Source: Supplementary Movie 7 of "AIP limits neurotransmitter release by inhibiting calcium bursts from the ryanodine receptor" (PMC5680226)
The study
The authors use the worm C. elegans to study AIPR-1, the worm version of the human protein AIP, and its role in neurotransmitter release. They use electrical recordings, behaviour, electron microscopy and calcium imaging, and compare normal worms with worms in which aipr-1, the ryanodine receptor gene ryr-1, or both are reduced.

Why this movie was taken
It is the wild-type one of four calcium movies (the others are the knockdowns). Motor neurons of the ventral nerve cord express the calcium sensor GCaMP6f (green, brighter when calcium rises). Young adults were glued to a coverglass and not stimulated; imaging was of a cord segment anterior to the vulva, at 16 frames per second for 2 min with an EMCCD camera. A-type motor neurons were the ones analysed. Top: fluorescence image with an intensity scale (0 to 16383); scale bar 2 µm. Bottom: green intensity plotted against time (min:s, 0:0 to 2:0), drawn as the movie plays; the measured region is not marked in the frames supplied.

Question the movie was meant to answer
How does calcium in a motor neuron behave over two minutes in an unstimulated wild-type worm?

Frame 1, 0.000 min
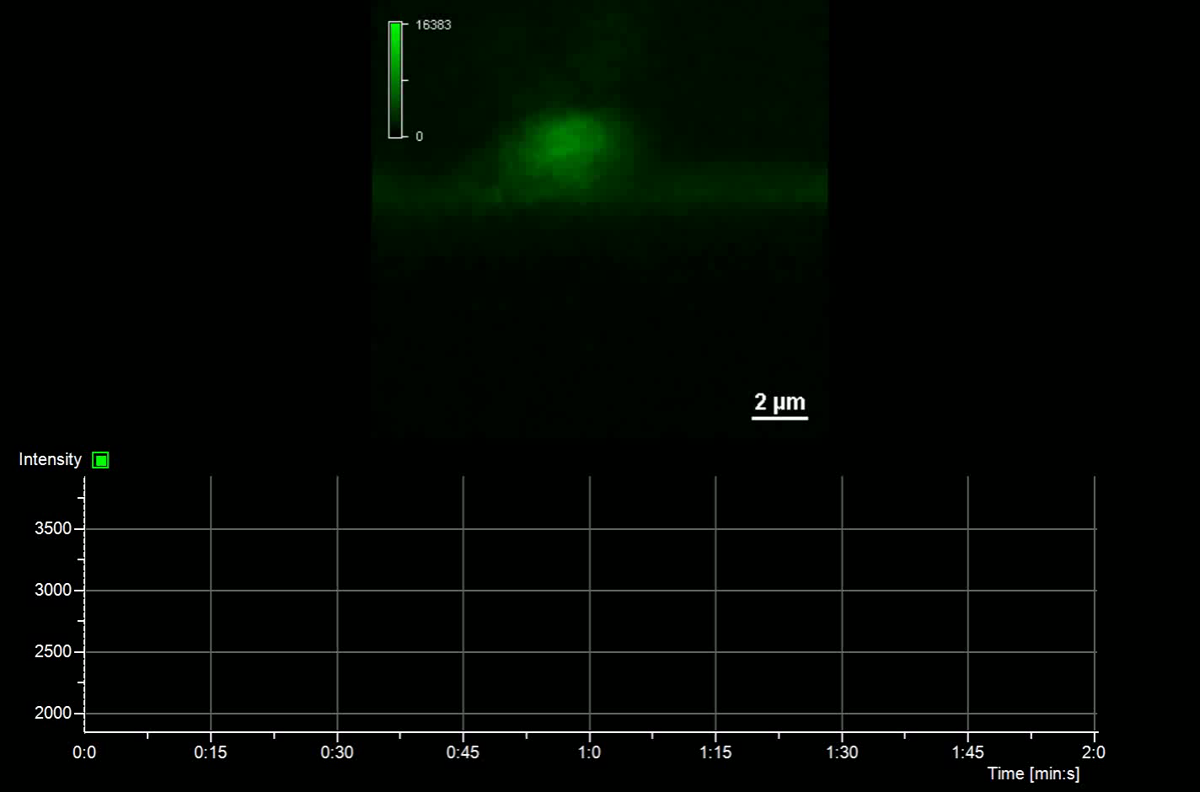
A single motor neuron cell body, about 4 µm across, sits against the ventral nerve cord, the bundle of neurites running beneath it as a dim band. GCaMP6f fills the neuron, so its fluorescence follows cytosolic calcium. If this is an A-type neuron, the class analysed, it releases acetylcholine onto body-wall muscle and helps drive backward movement. Other work shows that worm motor neurons rely heavily on voltage-gated calcium channels for their electrical activity, and that A-type neurons can generate rhythmic activity of their own as well as respond to command interneurons. Calcium entering through the membrane can be amplified by release from the endoplasmic reticulum through ryanodine receptors (RYR-1), then is cleared by pumps and exchangers. At the terminals, calcium triggers vesicle fusion; the soma signal reports the cell's activity only indirectly. With the worm glued and unstimulated, the recording asks what calcium this circuit produces by itself, the reference for reducing aipr-1 or ryr-1.

At this moment, the soma glows moderately, well below the top of the scale and brighter than the cord, partly because it is thicker and holds more sensor. The trace is still empty, so one frame cannot tell whether calcium is at rest, rising or falling.

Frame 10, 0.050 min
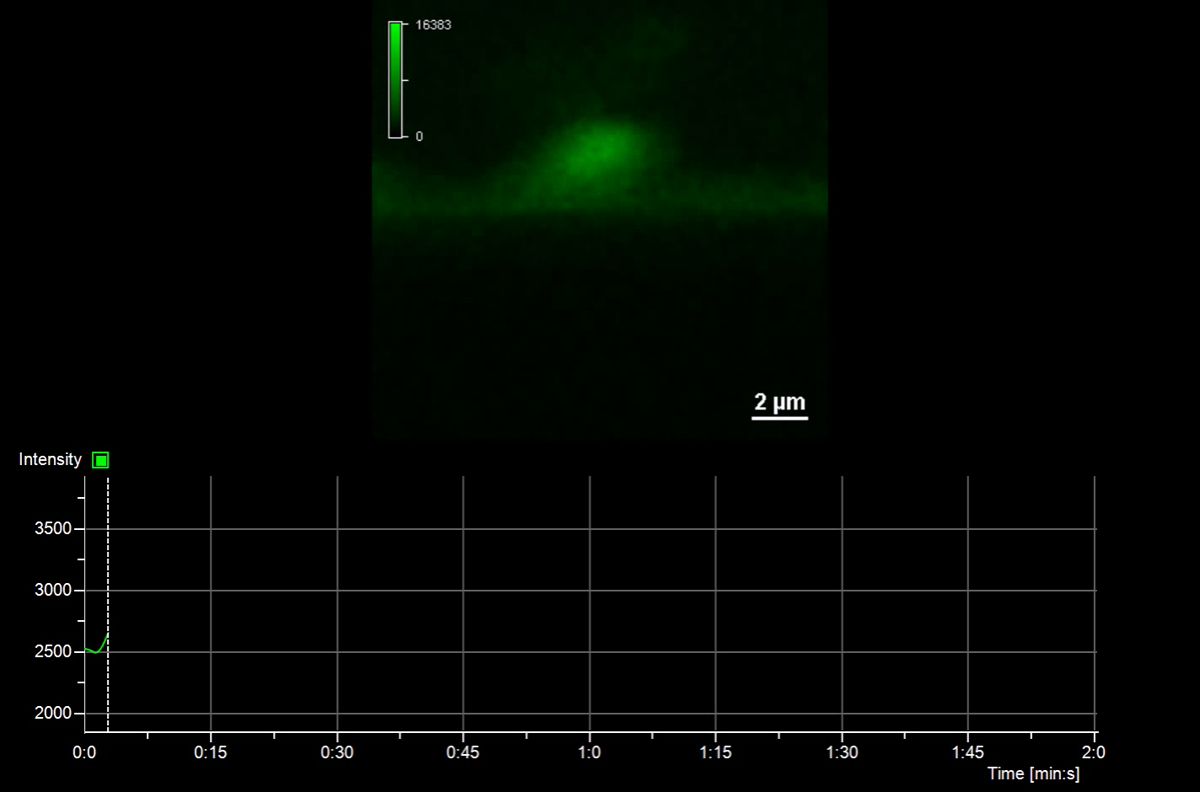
The neuron's calcium may be starting to climb, but the rise is small and coincides with movement. The GCaMP6f trace holds near 2500 for almost two seconds, then rises about 6% over the next second. A climb this gradual is slower than the sensor's own response, so if it is real, it would fit a building depolarization that opens voltage-gated calcium channels, perhaps with ryanodine-receptor release adding to it. The trace cannot separate those sources, or tell intrinsic activity from command-interneuron input.

As the signal rises, the soma slides roughly 1 µm along the cord and takes on a slanted, more compact outline. Neurons do not crawl at this speed; body-wall muscle is probably still contracting in the glued, unparalysed worm and dragging the tissue. That shift could itself brighten the measured region by changing focus or alignment, so a continued climb once the cell is still would be better evidence for calcium entry.

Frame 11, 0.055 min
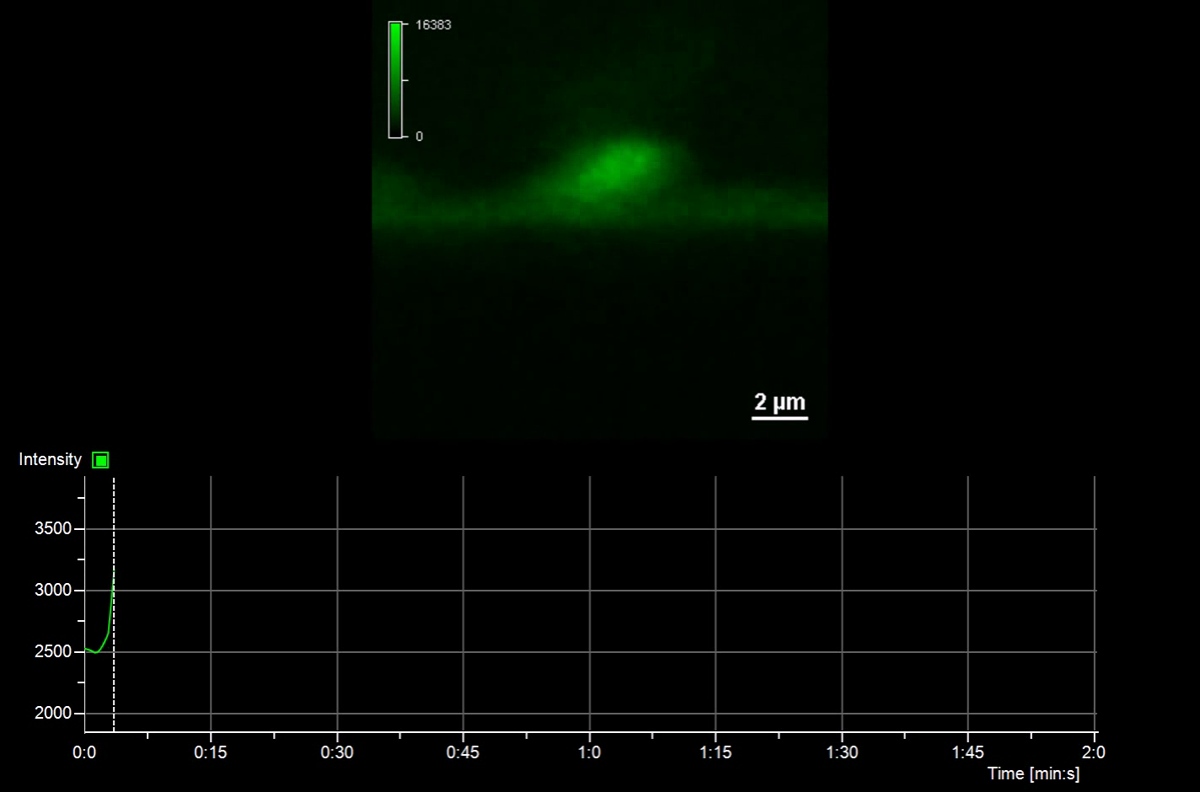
The motor neuron is probably entering a real calcium transient: the slow climb has turned steep, with the GCaMP6f trace going from about 2600 to above 3100 in roughly 0.7 s on the plot's clock, about 20%. The soma itself is brighter, so the rise is not simply the cell sliding into the measured region. The neighbouring cord brightens by a similar fraction, even when its light is summed across its width, so calcium may be rising in the cord's neurites too. A slow start followed by acceleration would fit depolarization recruiting more voltage-gated calcium channels, with ryanodine-receptor release possibly amplifying the entry, though the sensor's own nonlinear response to calcium can also steepen a rise.

The test of a climb in a still cell is not yet met. The soma shifts another 0.6 µm or so along the cord while soma and cord both move sideways, and the cord looks slightly sharper, so better focus may add to the signal. Movement and calcium could also share a cause, since motor neurons drive the muscle that probably pulls this tissue and may sense its stretch.

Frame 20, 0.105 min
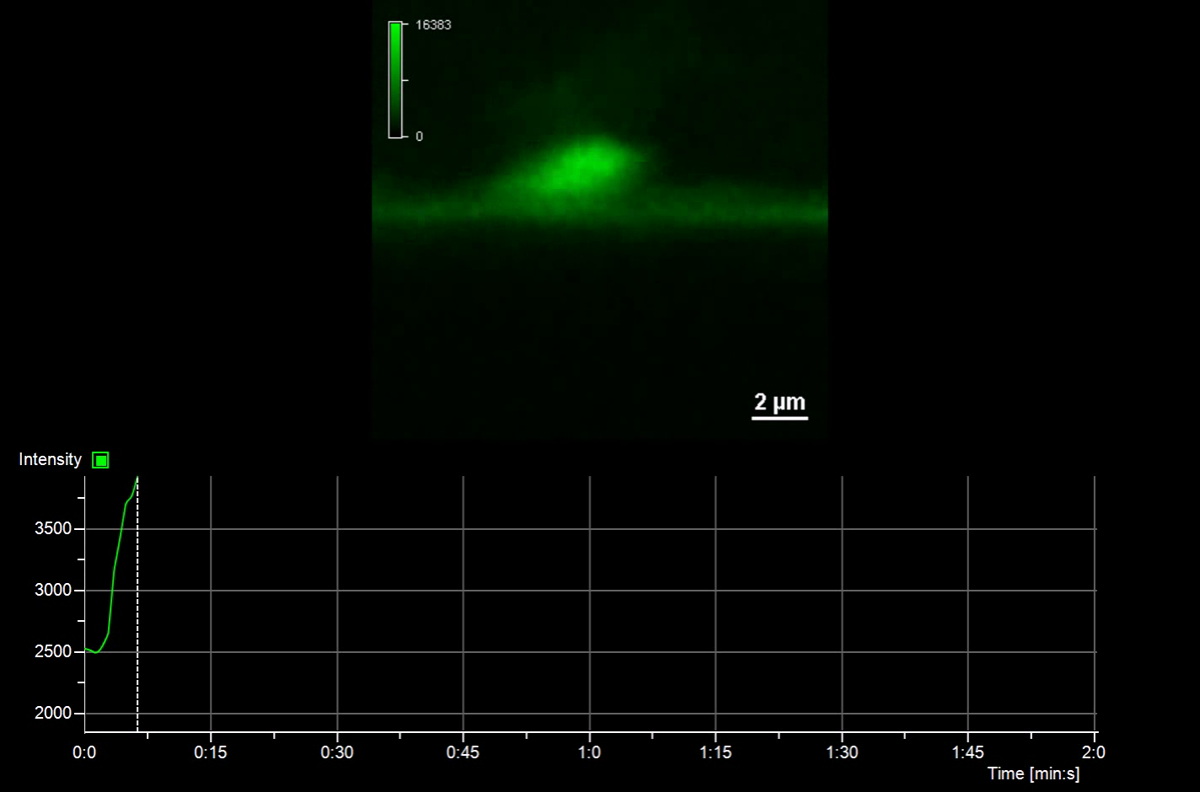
The motor neuron is now well into a sustained calcium transient, as GCaMP6f signal climbs from about 3100 to 3900 in roughly three seconds, some 55% above the starting level. The soma brightens by about 30% and keeps nearly the same slanted outline. The cord brightens by a similar fraction; part of this is sharper focus, but its light summed across its width also grows by about a fifth. Calcium is therefore probably rising in cord neurites as well as in this soma, which fits activity shared along the circuit or spreading through this neuron's own processes. The soma still drifts over 1 µm along the cord, so the still-cell test remains unmet, but this drift is slower than before while the signal keeps growing.

The rise runs at about 400 units per second until near 5 s, then drops to less than half that. Calcium is still accumulating, but removal by pumps and exchangers is probably catching up with supply, or voltage-gated channels are partly inactivating. A rise lasting seconds suggests prolonged or repeated depolarization rather than one brief event; RYR-1-dependent release could help prolong it, but only the knockdown comparison can test that.

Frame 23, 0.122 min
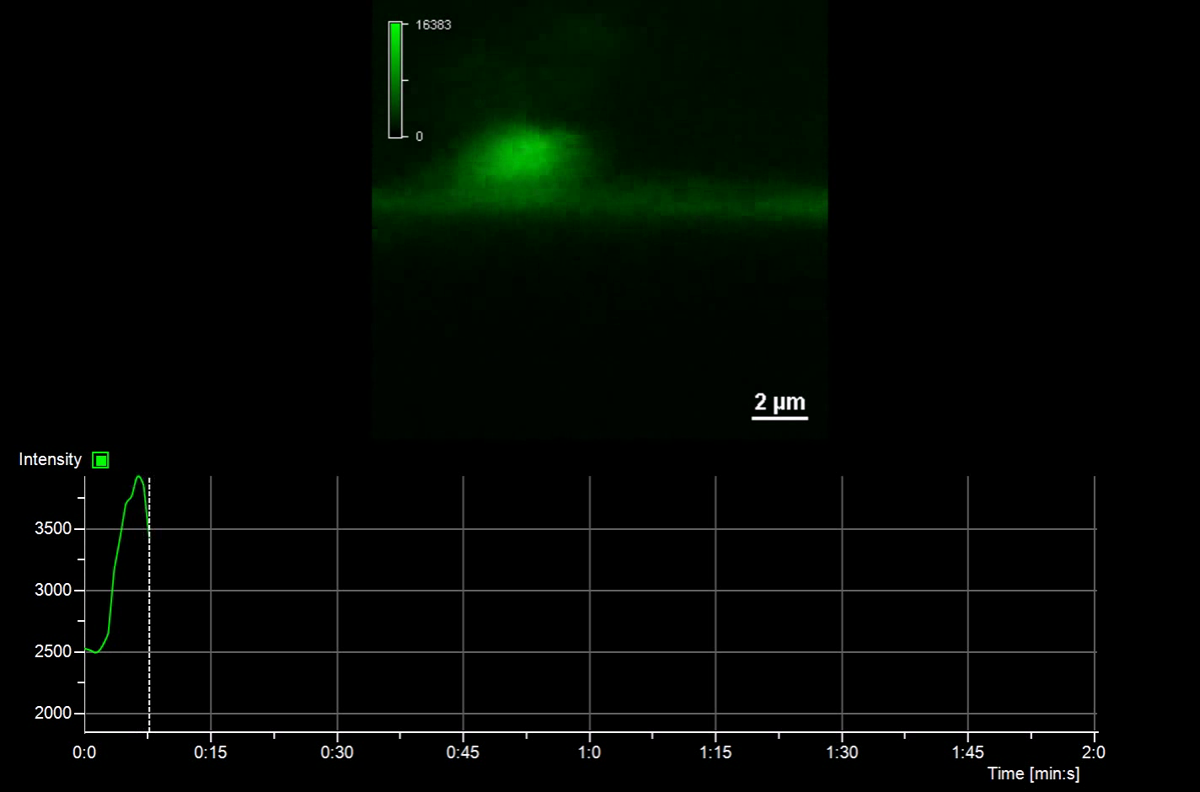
The motor neuron's calcium transient has probably peaked and begun to fall. The GCaMP6f trace tops out near 3900 at about 6.5 s, then drops to about 3450 by 7.6 s, losing roughly a third of its rise. A peak fits the earlier idea that removal was catching up with supply. For calcium to fall this soon, entry must have dropped, probably as the membrane repolarizes and voltage-gated channels close, while pumps return calcium to the endoplasmic reticulum and out of the cell. The fall, at several hundred units per second, is slow enough for GCaMP6f to report.

Movement still clouds the reading. The soma is pulled more than 2 µm along the cord and looks rounder, probably by muscle contraction. Most of that shift comes first, while the trace barely falls, so displacement alone does not explain the drop. The steepest loss, however, comes with a further shift and a blurrier, slightly dimmer cord, so defocus may exaggerate the decline.

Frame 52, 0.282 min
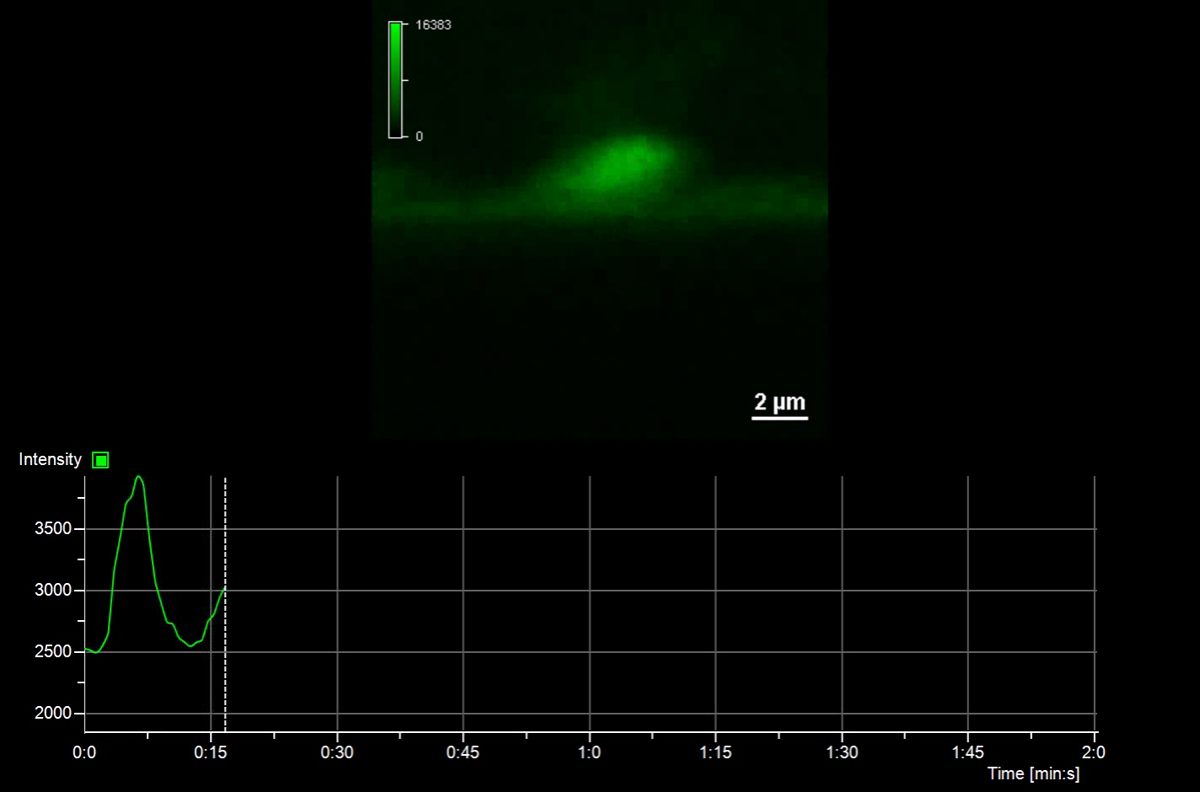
The motor neuron clears its first calcium load, then probably begins a second transient. GCaMP6f signal loses about half of its rise within two seconds of the peak, then declines more slowly to about 2550 near 12.5 s, almost the starting level. A fast phase with a slower tail fits entry stopping while pumps and exchangers remove calcium, more slowly as it nears rest; residual entry or RYR-1 release could also stretch the tail. The soma hardly shifts during the steep fall, so the decline is better supported than before, although the cord also dims and blurs.

Signal then climbs past 3000 by nearly 17 s. The upturn begins as the soma is pulled over 2 µm along the cord and becomes slanted again, so refocusing may contribute. Yet the climb continues after the soma nearly stops, which favours renewed calcium entry. The slanted shape accompanying both rises hints that muscle contraction and neuronal activity are coupled, but two events cannot establish a rhythm or its cause.

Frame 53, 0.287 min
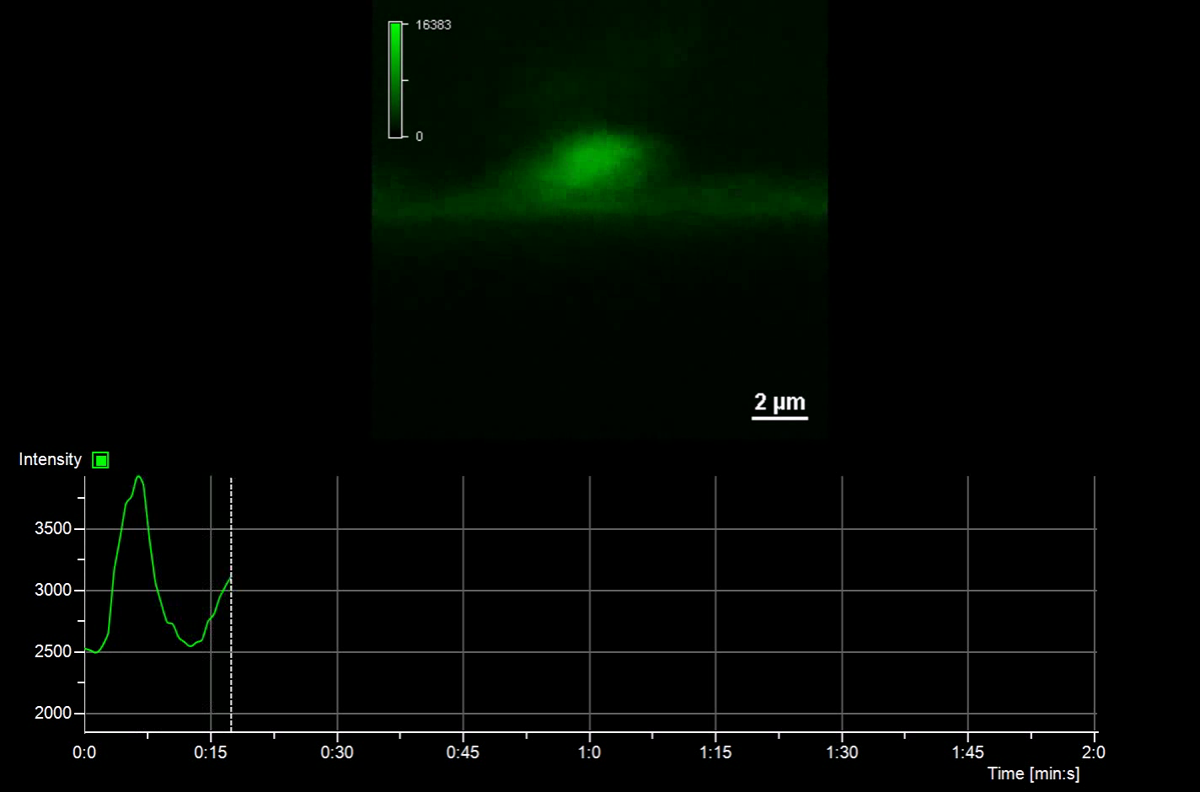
The motor neuron's second calcium rise probably continues but is slowing. The GCaMP6f trace gains only about 70 units in roughly 0.7 s, reaching just under 3100, with a slope of around 100 units per second against several hundred in the steep phase of the first transient. If this reflects calcium, weaker or less synchronous depolarization may be opening fewer voltage-gated channels, or clearance may already be nearly matching entry. Partial channel inactivation or incompletely refilled endoplasmic reticulum stores after the first transient are possible, but untested here.

The tissue is moving again: the soma is carried a little over 1 µm along the cord, probably by muscle contraction, and becomes blurrier, less elongated and slightly dimmer as the cord softens too. Better focus therefore cannot easily explain the small gain, but defocus may hide part of a larger one. With the measured region unmarked, this short change cannot show whether the transient is reaching its peak.

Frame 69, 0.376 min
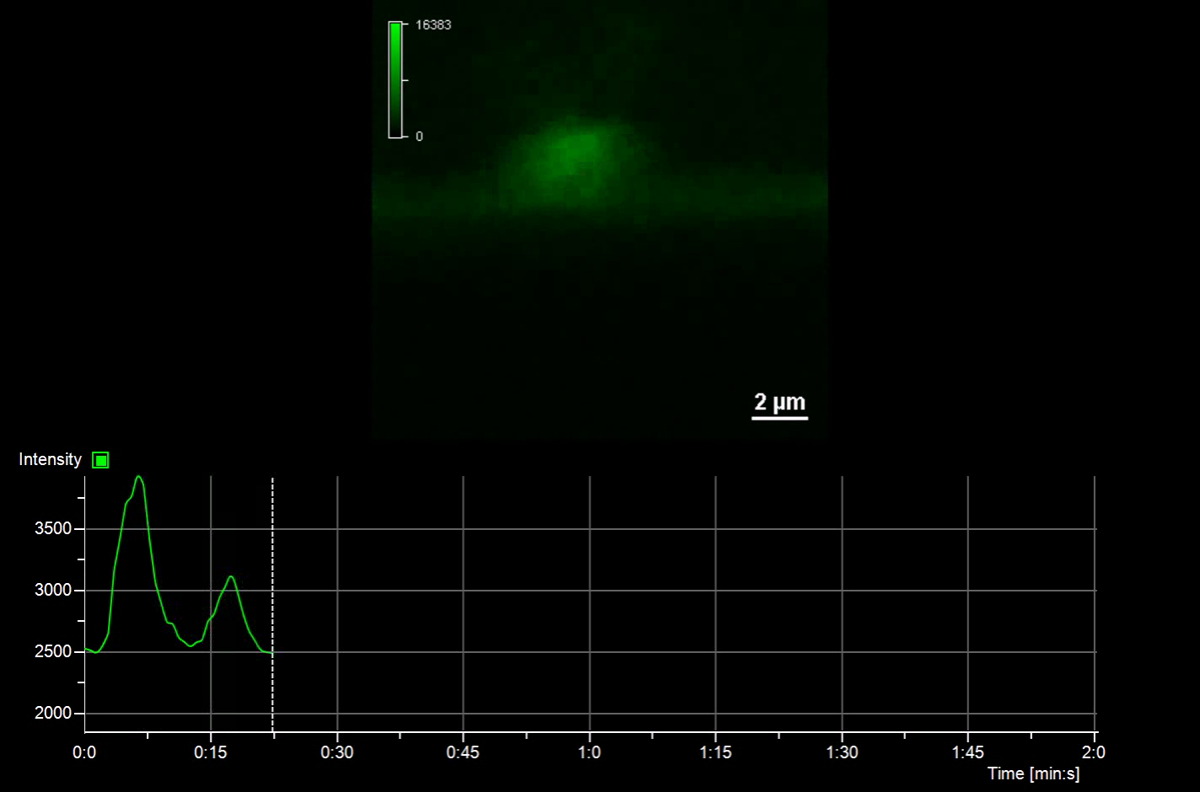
The motor neuron has ended its second calcium transient and returned to its starting level, so the slowing seen last time was the approach to a peak. GCaMP6f signal tops out near 3100 at about 17.5 s, falls steeply, then flattens at about 2500 by 22 s. The rise is roughly 40% as large as the first, yet loses half its height in a similar 1.5 s or so. That fits reduced calcium entry followed by the same clearance by pumps and exchangers, perhaps after a weaker or shorter depolarization.

The soma moves about 1 µm along the cord around the peak, but only a few tenths of a micrometre during most of the steep fall, so sideways shift explains little of it. The cord also dims and blurs, so defocus may still exaggerate the decline. The soma again becomes rounder as calcium falls, strengthening the association with movement but not its cause. The peaks lie about 11 s apart; two remain too few to establish a rhythm.

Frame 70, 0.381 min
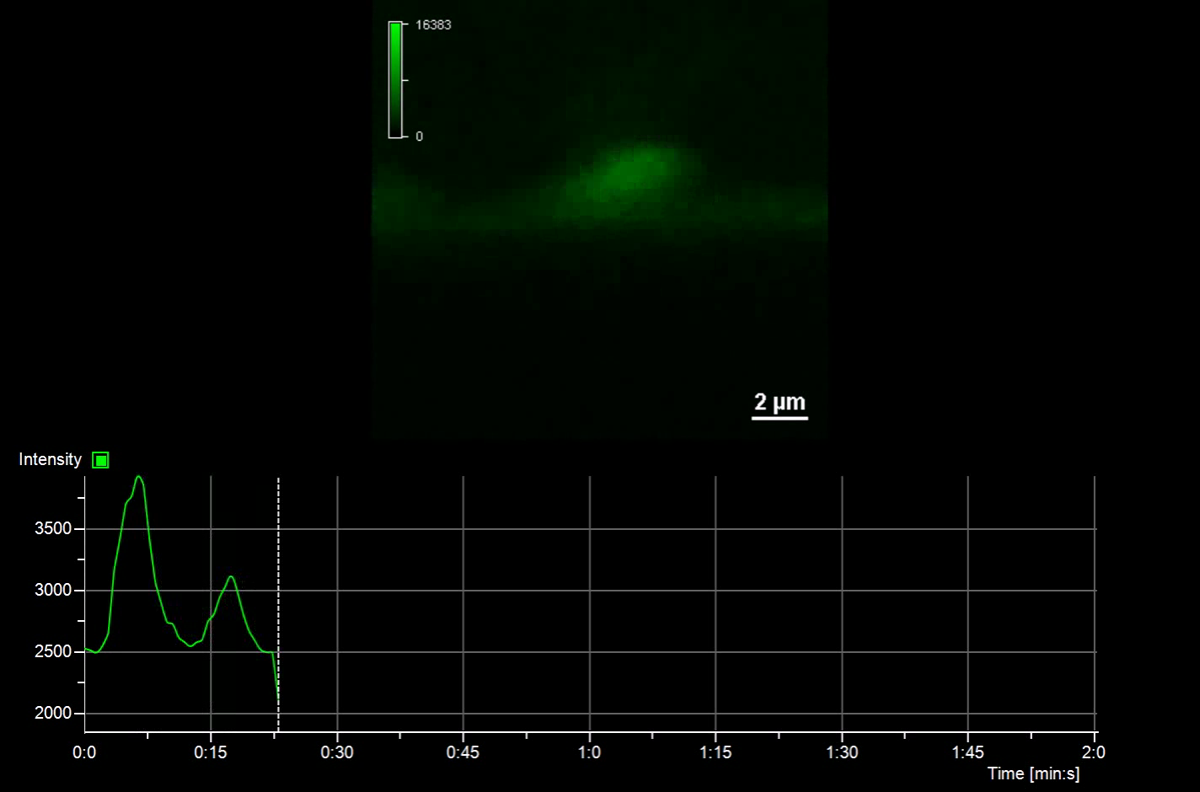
The motor neuron suddenly looks dimmer as the tissue is jerked, and this is hard to read as simple calcium clearance. The GCaMP6f trace plunges from 2500 to about 2100 in roughly 0.7 s, below any earlier level. The soma itself gives less light: its core dims by about a tenth and its summed light by nearly a fifth, while the cord dims much less. The drop begins abruptly from a flat, apparently resting level, unlike the previous clearance curves. Pumps slow as calcium nears rest, so a sudden loss this fast is hard to explain by removal alone, although ending a steady calcium entry could contribute.

The tissue jerks over the same interval: the soma is carried about 2 µm along the cord and closer to it, and becomes slanted and compact. A dim swelling, possibly a neighbouring cell body, again appears along the cord. Body-wall muscle contraction probably causes this and may tilt part of the soma out of the focal plane. Sliding out of the measured area does not explain the drop, because light summed over nearly the whole field falls too. The slanted shape now accompanies a falling trace, which weakens the earlier suggestion that it marks high calcium.

